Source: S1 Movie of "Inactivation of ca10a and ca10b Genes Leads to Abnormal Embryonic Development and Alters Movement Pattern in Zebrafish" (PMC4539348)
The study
The authors examine two zebrafish genes, ca10a and ca10b, which code for carbonic anhydrase related proteins. They reduce their expression with antisense morpholinos injected into early embryos, or disrupt them with CRISPR/Cas9, and study development and swimming.

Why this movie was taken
It is the wild-type control for the swim pattern analysis, to be compared with films of ca10a and ca10b morphants. The larvae are 5 days post fertilization (5 dpf). According to the methods, larvae were placed five to a Petri dish in embryonic medium, left to settle for 2 min, then filmed free-swimming through a stereomicroscope. Single greyscale panel, 320 by 240 pixels; no fluorescent marker or colour code is described. No clock or scale bar is visible in the two frames seen, and the frame interval and duration of this film are not stated. Many of the file's frames are repeats (2829 frames, about 448 distinct). One sentence in the paper cites the movie numbers differently, but the caption says wild type.

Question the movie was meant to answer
How do untreated 5 dpf larvae move and hold their bodies in the dish?

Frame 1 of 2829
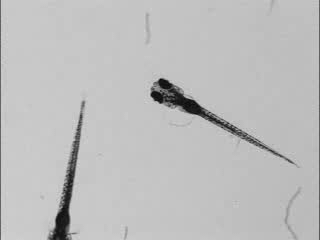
These 5 dpf wild-type zebrafish larvae carry a complete swimming circuit. In larval zebrafish generally, the hindbrain and midbrain send descending commands to spinal networks, whose motor neurons contract the segmental trunk muscle alternately on left and right. The resulting body wave drives short bouts separated by rests or glides. Inner-ear otoliths, the cerebellum and an inflated swim bladder help keep the animal upright. Carbonic anhydrase related proteins lack the usual zinc-dependent catalysis, and ca10 genes are expressed largely in the nervous system, so knocking them down could disturb motor control, balance or development. This film sets the untreated baseline for that comparison.

The fully visible larva holds itself dorsal side up: its two pigmented eyes flank the head symmetrically, as they would not in an animal lying on its side. Its trunk and tail form a straight axis, so no strong bend or body wave is under way; it is either resting or gliding, which one frame cannot distinguish. The dark trunk behind the head probably combines melanophores with the swim bladder and gut, though inflation cannot be judged here. A second larva, its head outside the field, also holds its tail nearly straight, pointing away from its neighbour's axis, so the two show no common heading.

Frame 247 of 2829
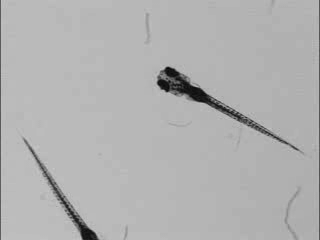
The partly visible larva rests, then makes one abrupt turn. It holds its place and straight posture for most of the interval. Late on, its tail bends into a deep C, concave on the inside of the turn, and its swinging head briefly comes into view. Over the next two sampled moments the bend shrinks toward the tail tip and vanishes, leaving the body axis rotated by roughly 45 degrees and the trunk farther out of the field. In larval zebrafish, such turns come from stronger contraction of trunk muscle on one side, driven by descending hindbrain commands while commissural inhibition silences the other. Hindbrain spinal projection neurons do this by enlarging only the first tail cycle of a bout [PMC3752323]. Whether this turn was spontaneous or evoked is unclear.

The fully visible larva stays upright and straight and does not react to its neighbour's turn. It shifts gradually and almost exactly sideways relative to debris that stays put, so the earlier choice between rest and forward glide now favours rest. It is probably being carried by slow water flow while suspended off the bottom, consistent with near-neutral buoyancy, though pectoral-fin adjustments cannot be excluded.

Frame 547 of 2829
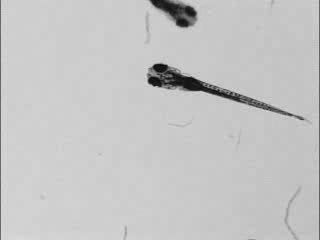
The fully visible larva breaks its rest with one small swim bout, then rests again. Partway through, its trunk and tail take a shallow S-shape, with the tail tip curving opposite to the trunk; the wave fades within about two sampled moments. It ends straight, turned about 10 degrees, and has advanced less than a tenth of a body length. This is the first direct sign of its body wave. In larval zebrafish, such waves arise as spinal rhythm circuits activate muscle segments in head-to-tail sequence, alternating sides, and slight left-right imbalance steers the bout. It remains upright and barely drifts afterward, so balance and posture survive the bout.

The partly visible larva leaves headfirst in two bouts of its own. Its tail is first thrown into an S, straightens and slides slowly in a fading glide, then curves again just before it disappears, so muscle-driven waves, not drift, carry it out. A third larva appears as the first of these bouts ends, pauses at the edge, then advances, both eyes visible. Its softer focus suggests a different depth. The central larva shows no visible response to its approach, so these actions appear uncoordinated.

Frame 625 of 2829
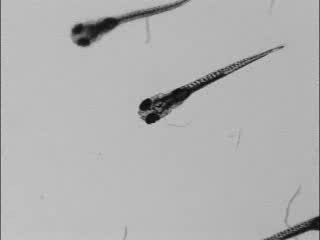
The larvae now make routine turns, and this time the central larva's bend is caught. After a long rest, its head and front trunk swing round while the hind trunk and tail lag, curving the body toward the inside of the turn. Over the next two sampled moments the same-sided curve grows shallower and retreats toward the tail tip; then the larva is straight, reoriented by roughly 40–45 degrees with little travel, and rests upright. This supports one-sided trunk contraction passing tailward. No opposite bend appears, although one could fall between samples. Thin projections beside the head, present while the body is curved and gone once it straightens, are probably abducted pectoral fins, which could help steer or stabilise.

Just before this, a fourth larva swims headfirst through the field's edge, then rests with its tail straight. Its wake could have triggered the turn through lateral-line hair cells, but spontaneous turning fits equally well. Late on, the softly focused larva, if the same individual, reverses its sideways heading, turning about 120–130 degrees. Its tail is still slightly curved, while the central larva does not respond.

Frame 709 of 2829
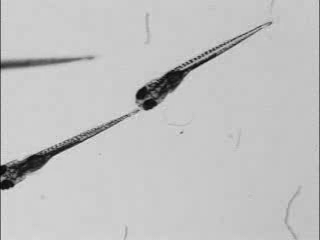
Swimming activity moves between individuals while the central larva keeps resting. The softly focused larva swims toward the field's edge with its tail in alternating curves; then its tail straightens and slides with shrinking steps, as expected when water drag slows a glide after muscle activity stops. The fourth larva rests, then curves its trunk sharply back into view at one edge and is gone. At that same moment a sharply focused newcomer's head appears at another edge, so these are two animals starting almost together. Within the next gap the newcomer turns by roughly 90 degrees, pectoral fins probably spread and tail shallowly curved. Its tail then straightens as the body glides and rotates nearly 30 degrees more, until the head reaches the field's edge.

As the newcomer passes, the central larva shifts sideways and rotates only about 5–8 degrees with its body straight, probably pushed by the swimmer's wake. Its eye centres move about 13% closer together and both eyes look broader, as a small roll would produce, but it remains essentially upright. Even with the swimmer's tail tip close to its snout, it makes no visible escape bend, so any lateral-line or touch input evoked no sampled response.

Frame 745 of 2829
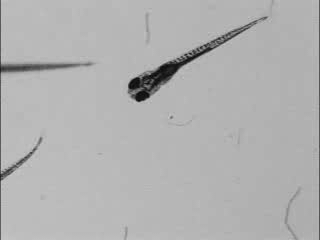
The newcomer ends its pause and begins a new swim bout, while the central larva keeps resting. At first the newcomer's straight body slides slowly headfirst and turns only about 5 degrees, consistent with a fading glide or drift. Then its head and front trunk swing to one side while the tail arches over, strongly concave on the inside of that swing. By the next sampled moment the head has left the field and the tail curves the opposite way; by the end that second curve is shallower and most of the body is gone. Both half-cycles are thus visible: trunk muscle contracts on one side, then the other, as spinal rhythm circuits would drive it, and the larva is propelled out of the field.

The central larva slides mostly sideways, straight and with its heading unchanged, as a nearby suspended particle drifts the same way, so gentle flow is probably carrying it. Its eyes separate again, which fits recovery from the suspected roll. Roll-tilted zebrafish larvae can right themselves by a vestibular reflex that bends the body slightly near the swim bladder [PMC10006170]; no such bend is resolved here, and a passive return is also possible. The neighbour's bout draws no visible bend from it.

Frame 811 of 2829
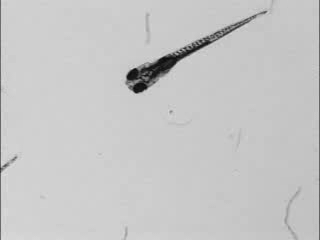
Two larvae at the field's edge show opposite ends of a swim bout. The newcomer finishes first: its shallow remaining tail curve is straight by the next sampled moment, then the tail withdraws along its own axis in shrinking steps. This fits trunk muscle falling silent while drag slows a forward glide.

The softly focused larva rests for most of the interval with its tail straight, slipping slowly sideways. It then launches abruptly: the whole visible tail swings round by roughly a third of a right angle or more, hooks strongly to one side as the body advances, and only the tip is left before it disappears. The bend indicates vigorous muscle contraction on the concave side, but with the head hidden, a turn and a fast forward bout look alike.

The central larva stays upright and straight through both events, with no sampled response to its neighbour's launch. It drifts sideways, rotating only a degree or two, again with the suspended particle. The soft-focus larva had drifted the opposite way, so flow probably differs across the dish or with depth, although small fin movements could contribute.

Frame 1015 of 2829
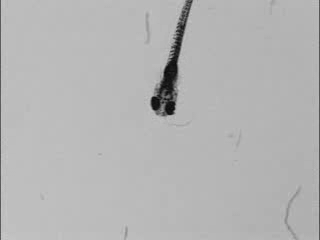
The central larva ends a long rest with one quick turn, then holds itself straight again. It reorients by about 45 degrees with little forward travel, and the driving bend is caught: the head already points along the new heading while trunk and tail curve round in a deep C, concave on the inside of the turn. At the next two sampled moments this curve shrinks on the same side until the visible body is nearly straight. This fits a strong one-sided trunk contraction travelling tailward, as in its earlier caught turn; any counterbend is unsampled or hidden, because the tail now leaves the field. Its eyes still flank the head, so it comes out of the turn upright.

Before turning, its sideways drift fades, and the suspended particle slows too, which strengthens the idea that water flow was carrying the resting animal. Its head now lies where the particle was, probably hiding it. Orienting toward a prey-sized object is possible at 5 dpf, but with no clear eye convergence a spontaneous turn fits as well.

Earlier, the neighbour at the edge, probably the newcomer, holds its straight tail almost still, then vanishes between samples, suggesting a new bout. The central larva keeps resting for many samples afterward, so that departure is an unlikely trigger.

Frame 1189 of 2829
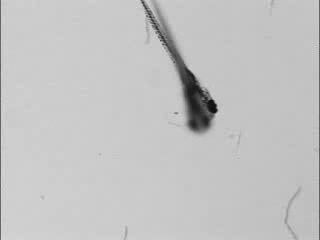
The central larva rests straight and upright while a softly focused larva, perhaps the earlier one, overtakes it at another depth. The intruder enters headfirst, then slides along the resting trunk in shrinking steps, as in a fading glide. Even this overlap draws no bend from the central larva at first.

Then both animals act together. At the first sampled moment the central larva's head has swung about 15–20 degrees with its trunk curved toward the inside of the turn, and the intruder's hind trunk has curved as well. By the next moment the central larva has nearly completed a reorientation of about 45 degrees, with little forward travel, while the intruder advances along almost the same line. The intruder's wake or a touch could have excited lateral-line or skin sensory neurons and triggered the turn, but the two onsets cannot be separated, and a similar-sized turn occurred earlier without a close neighbour. Both of the central larva's eyes remain visible during the turn, so it is upright then; afterward the intruder hides one of them.

A particle emerges at the snout and remains beside the vacated spot, supporting the idea that the head had hidden it; no capture is evident.

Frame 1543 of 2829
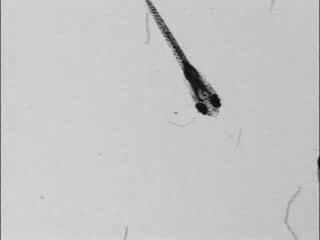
The softly focused larva swims out in separate bouts while the central larva returns to rest. In the first, its front body swings to a new heading while its tail hooks into a deep curve; by the next sampled moment the tail curves the other way, then it straightens while the forward steps shrink, as expected when alternating trunk contraction gives way to a glide slowed by drag. After a near-standstill it fires a second bout, its tail again curving strongly to one side and then the other, and once more comes almost to rest. A final slant of its tail as it leaves suggests a third bout or turn. This is the bout-and-glide rhythm shown by one animal several times in succession.

The central larva neither bends nor follows, even with the swimmer's tail tip at its snout. The nearby particle also stays put, so the wake at that depth was probably weak, although the particle may be stuck to the bottom. The eye on the swimmer's side looks small only while the blurred tail lies across it and regains its size as soon as the tail swings away, so this reflects masking, not a roll. The larva now rests upright. A sharply focused dark body, probably another larva, is just entering.

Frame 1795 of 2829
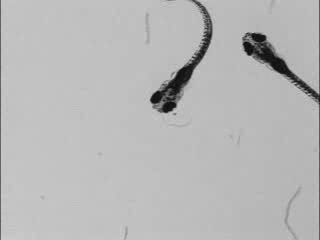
The central larva breaks a long rest with the strongest bend caught so far, and this time the turn is away from an approaching neighbour. Its head swings about 70 degrees between two samples, while trunk and tail form a deep C, concave on the inside of the turn. Trunk muscle on that side must be contracting strongly, probably with the opposite side inhibited. This could be an escape C-start, which in zebrafish is driven by Mauthner and related hindbrain cells. A large routine turn fits too, since speed is unsampled. The turn also brings the head beside the particle, so orienting toward it cannot be excluded. Both eyes remain visible on either side of the head.

The dark body was indeed a larva. It edges in, advances sharply, then turns in smaller steps, its tail nearly straight. Thin projections beside its trunk are probably spread pectoral fins, perhaps steering or braking. Its nearness makes wake-evoked lateral-line input plausible, though the central larva stayed still through its fastest sampled advance.

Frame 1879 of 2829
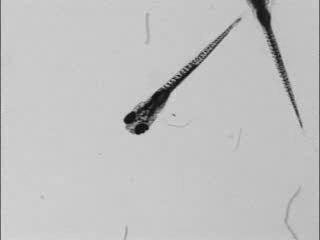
The central larva's large turn ends quickly, and the animal returns to upright rest. The C-bend does not reverse in view: over two sampled moments it shrinks on the same side toward the tail tip, and by the third the tail lies in line with the head. Heading stays almost unchanged, and the body advances about a fifth to a quarter of a body length. Probable pectoral fins stand out beside the trunk while the tail is still curved, then fold. This fits a one-sided contraction that travels tailward and fades, though a brief counterbend could fall between samples. A startle C-bend in zebrafish larvae is usually followed by a strong counterbend and fast swimming [PMC3281131], so this short advance favours a routine turn without excluding an escape. The larva passes the stationary particle, which weakens the prey-orienting idea.

The neighbour rests nearly motionless for several samples, then turns about 30 degrees. Its hind tail curves toward the inside of the turn, as one-sided contraction travelling tailward would produce, while probable pectoral fins stand out on both sides. The tail straightens as the head leaves the field, and the last step is much smaller, fitting a fading glide. Although the neighbour passes close to its tail tip, the central larva shows no sampled response.

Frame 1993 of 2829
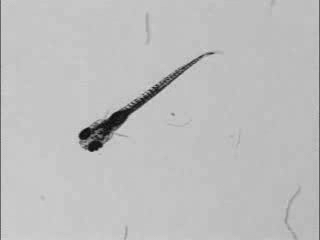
The central larva answers a long rest with forward swimming this time, and the neighbour moves first. The neighbour barely shifts for several samples, then throws its trunk and tail into a deep C, concave on the inside of a turn of roughly 55 degrees. Its tail next takes an S-shape and straightens as it slides headfirst out of the field, the tip passing close to the central larva's tail tip.

During that pass the central larva, still straight, is nudged slightly sideways and its eyes move about 8% closer together, as in the earlier suspected roll, so the wake probably reaches it. A thin projection, probably a pectoral fin, then stands out. Next its trunk and tail form an S, and it advances about a third of a body length over a few sampled moments while turning only about 10 degrees. At the end its tail tip is still curved and the fins are still spread. This fits alternating trunk contractions sending the bend tailward while the fins stabilise or steer. The order is clear, and a response through lateral-line, skin or vestibular sensors is plausible, but a spontaneous bout remains possible. The modest advance without a deep C-bend gives no clear sign of escape.

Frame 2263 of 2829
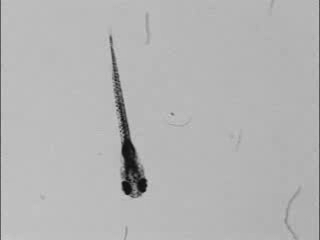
The central larva completes its forward bout, rests upright, then makes another quick turn. After the bout its tail tip straightens with no further change of heading, and the probable pectoral fins no longer stand out, so they have probably folded against the body. In larval zebrafish, these fins beat in alternation during slow swimming and are still during fast escape swimming [PMC3281131], so their earlier spread favours a slow bout over an escape. During the rest, the straight body slowly yaws about 9 degrees back, perhaps through gentle flow or small fin movements.

The larva then reorients by about 50 degrees, while its body centre moves roughly a sixth of a body length, and the muscle sequence is caught. First the head swings while trunk and tail form a deep C, concave on the inside of the turn. At the next sampled moment the trunk curve is shallow and the tail tip curves to the outside, as expected if the opposite side contracts in turn; then the body is straight. Probable pectoral fins stand out while it bends. No neighbour is visible and the larva does not face the small particle, so a spontaneous turn is most likely, although unseen stimuli remain possible. Its eyes still flank the head symmetrically, so balance survives the turn.

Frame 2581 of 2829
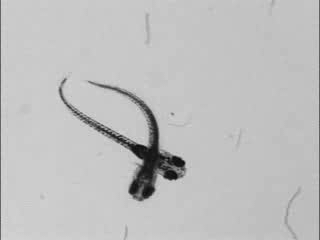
Two neighbouring larvae, after lying side by side, turn in quick succession. The central larva first rests upright and straight, yawing only a few degrees. A softly focused larva then enters headfirst and slides alongside in shrinking steps, fitting a fading glide. Even when their heads and tails overlap in view for many samples, neither larva bends at first.

The central larva moves first: its trunk and tail curve in an S while the newcomer is still straight beside it. By the next sampled moment, if sharp pigment and focus identify them correctly, the central larva has turned about 45 degrees toward the newcomer's side and crosses it in view, while the newcomer swings its head back the other way in a deep C. Each is concave on the inside of its turn, as expected from one-sided trunk contraction; the central larva's bend remains only near its tail tip, so its contraction has travelled tailward.

This order suggests that wake or touch from the central larva could have evoked the newcomer's turn, while nothing sampled triggers the central larva's own, although the close overlap may have. Crossing without separating does not look like simple mutual avoidance, though an escape C-start cannot be excluded. Their eyes remain paired on each head, so both look upright.

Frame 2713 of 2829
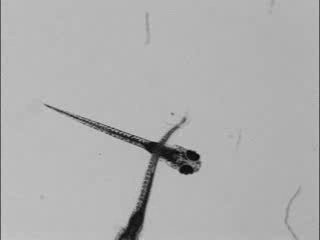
Both larvae finish their turns with only modest forward travel, then rest with their bodies still crossing in view. The newcomer's deep C becomes shallower, with its tail tip already flicking the other way, and by the following sampled moment its tail lies in line behind the head; it advances about a third of a body length. The central larva's tail tip straightens over the same moments and its trunk axis swings about 10 degrees, with roughly a tenth of a body length of travel. The newcomer then slides in shrinking steps to a stop, as drag would slow it. Pausing with its tail across its neighbour favours routine turns over escape, without excluding an evoked start.

At the end the newcomer begins another bout. Its hind tail curves strongly to one side while its front trunk bends the other way, an S-shape expected when alternating contractions travel tailward along the spinal segments. The central larva stays upright and straight, with no sampled response as this tail sweeps across it; the two may lie at different depths.

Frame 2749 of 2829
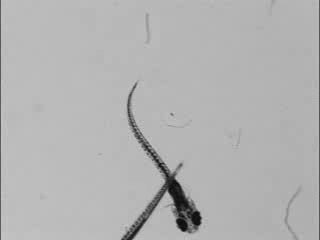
The central larva ends its rest with another turn of about 45 degrees, and this time its opening tail bend and the counterbend are both caught. First a slight curve appears in the hind tail while the head is still in place, probably the bout's onset. Next the head and front trunk point close to the new heading while the hind tail curves toward the inside of the turn, the trace of the turning contraction as it travels tailward. By the end the hind tail curves toward the outside, as expected if the opposite muscle then contracts. This shows directly that the two sides take turns within one turn. The body advances about a quarter of its length, thin projections beside the head are probably spread pectoral fins, and the paired eyes show it remains upright.

The newcomer finishes its bout first: its tail straightens, its axis rotates, and its trunk leaves the field. It then lies almost still, tail across its neighbour's head, for several samples. That delay makes its wake an unlikely trigger, though touch remains possible. Its tail stays put as the central larva's body swings across it, strengthening the idea of different depths.

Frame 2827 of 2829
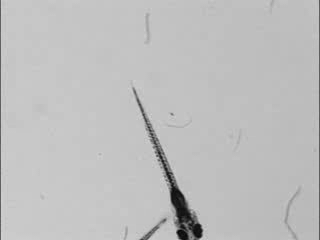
The central larva finishes its turn and returns to straight, upright rest as the film ends. Its outward tail curve shrinks and then vanishes, bringing the tail into line with the trunk, while its body advances less than a tenth of a length. The probable pectoral fin beside the head no longer stands out clearly and has probably folded back. The larva then yaws only about 3 degrees, consistent with silent trunk muscle and slight drift, and its eyes remain paired.

The newcomer rests with its tail across this larva for several samples, then starts another bout. Its tail arches to one side over two sampled moments, sweeping across the resting larva's trunk, and pulls back by roughly a third of a body length. It is then straight, rotated about 10–15 degrees, and barely moves, as in a brief bout fading into a glide. The central larva shows no sampled response as the tail leaves its flank.

Together, these wild-type larvae show upright posture and brief bouts or turns between rests, the baseline for comparison with morphants.

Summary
Wild-type larvae alternate rest with brief swimming bouts. From other work, hindbrain and midbrain commands recruit spinal circuits that contract left and right trunk muscle in head-to-tail waves, while vestibular signals help keep the body upright. Times are frame numbers, because the frame interval is unknown. The central larva rested straight and drifted passively (1–247), made a small S-shaped bout (341–351), then turned 40–50 degrees with little travel, each time with the bend in view (581–596, 1006–1016, 1166–1171). Its strongest bend, a deep C, swung the head about 70 degrees (1795) and faded on the same side (by 1811). It swam forward with probable pectoral fins spread (1986–1993), turned about 50 degrees through a C and an opposite tail-tip curve (2231–2241), and turned again beside a neighbour (2576–2591). A later turn showed bend and counterbend (2746–2751), direct evidence of alternating contraction, and it ended upright and at rest (2827). Neighbours entered, turned, glided and left throughout, with alternating tail curves visible (736–741, 1241–1246). The central larva usually ignored them. Evoked turns remain possible at 1166 and 1795, and an evoked bout at 1986, just after a neighbour's C-bend; at 2576 it moved before its neighbour did.

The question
The movie answers this partly: posture clearly, swimming pattern qualitatively. Resting larvae hold a straight trunk and tail, dorsal side up, with paired eyes (1, 1015, 2263, 2827); at most a slight roll appears, then reverses (671–761). They move in brief bouts and turns separated by rests, bending the body and straightening again within a few sampled frames (236–246, 581–596, 1795–1811, 2231–2241). Neighbours' shrinking steps fit glides slowed by drag (709, 811, 1241–1261). Speed, tail-beat frequency and bout duration cannot be measured without a frame interval, especially with repeated frames; bends can also be missed between frames. Most evidence comes from one fully visible larva, and neighbours leave the field, so variation between larvae and whole-dish paths remain unknown.

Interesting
1. The central larva's turns often cluster near 40–50 degrees, with little forward travel (581, 1006, 1166, 2231, 2576, 2746). This could reflect a repeated routine-turn command; in other work, hindbrain projection neurons set turn size through the first tail cycle, and light-guided turns averaged about 39 degrees [PMC3752323]. Confidence is moderate: the sample is small, and one turn reached about 70 degrees. High-speed tracking of many larvae, then hindbrain calcium imaging or ablation, would test it.

2. Resting larvae tolerate close passes and even overlapping bodies (709, 1241–1311, 2436–2571, 2591–2816). They may filter weak lateral-line input, or simply lie at different depths. Confidence is high that no bend was sampled, low about the cause. Simultaneous side-view filming, calibrated water pulses and lateral-line hair-cell ablation would separate these.

3. The central larva's eyes moved about 13% closer together as a swimmer passed, then separated (671–761), and moved about 8% closer as another's wake arrived, just before its own bout (1971–1981). This suggests small wake-driven rolls, the first followed by righting. Confidence is low to moderate, because passive recovery and fin movements fit too. Controlled tilts with side-view imaging, comparing larvae with and without functional utricular otoliths, would test vestibular control.

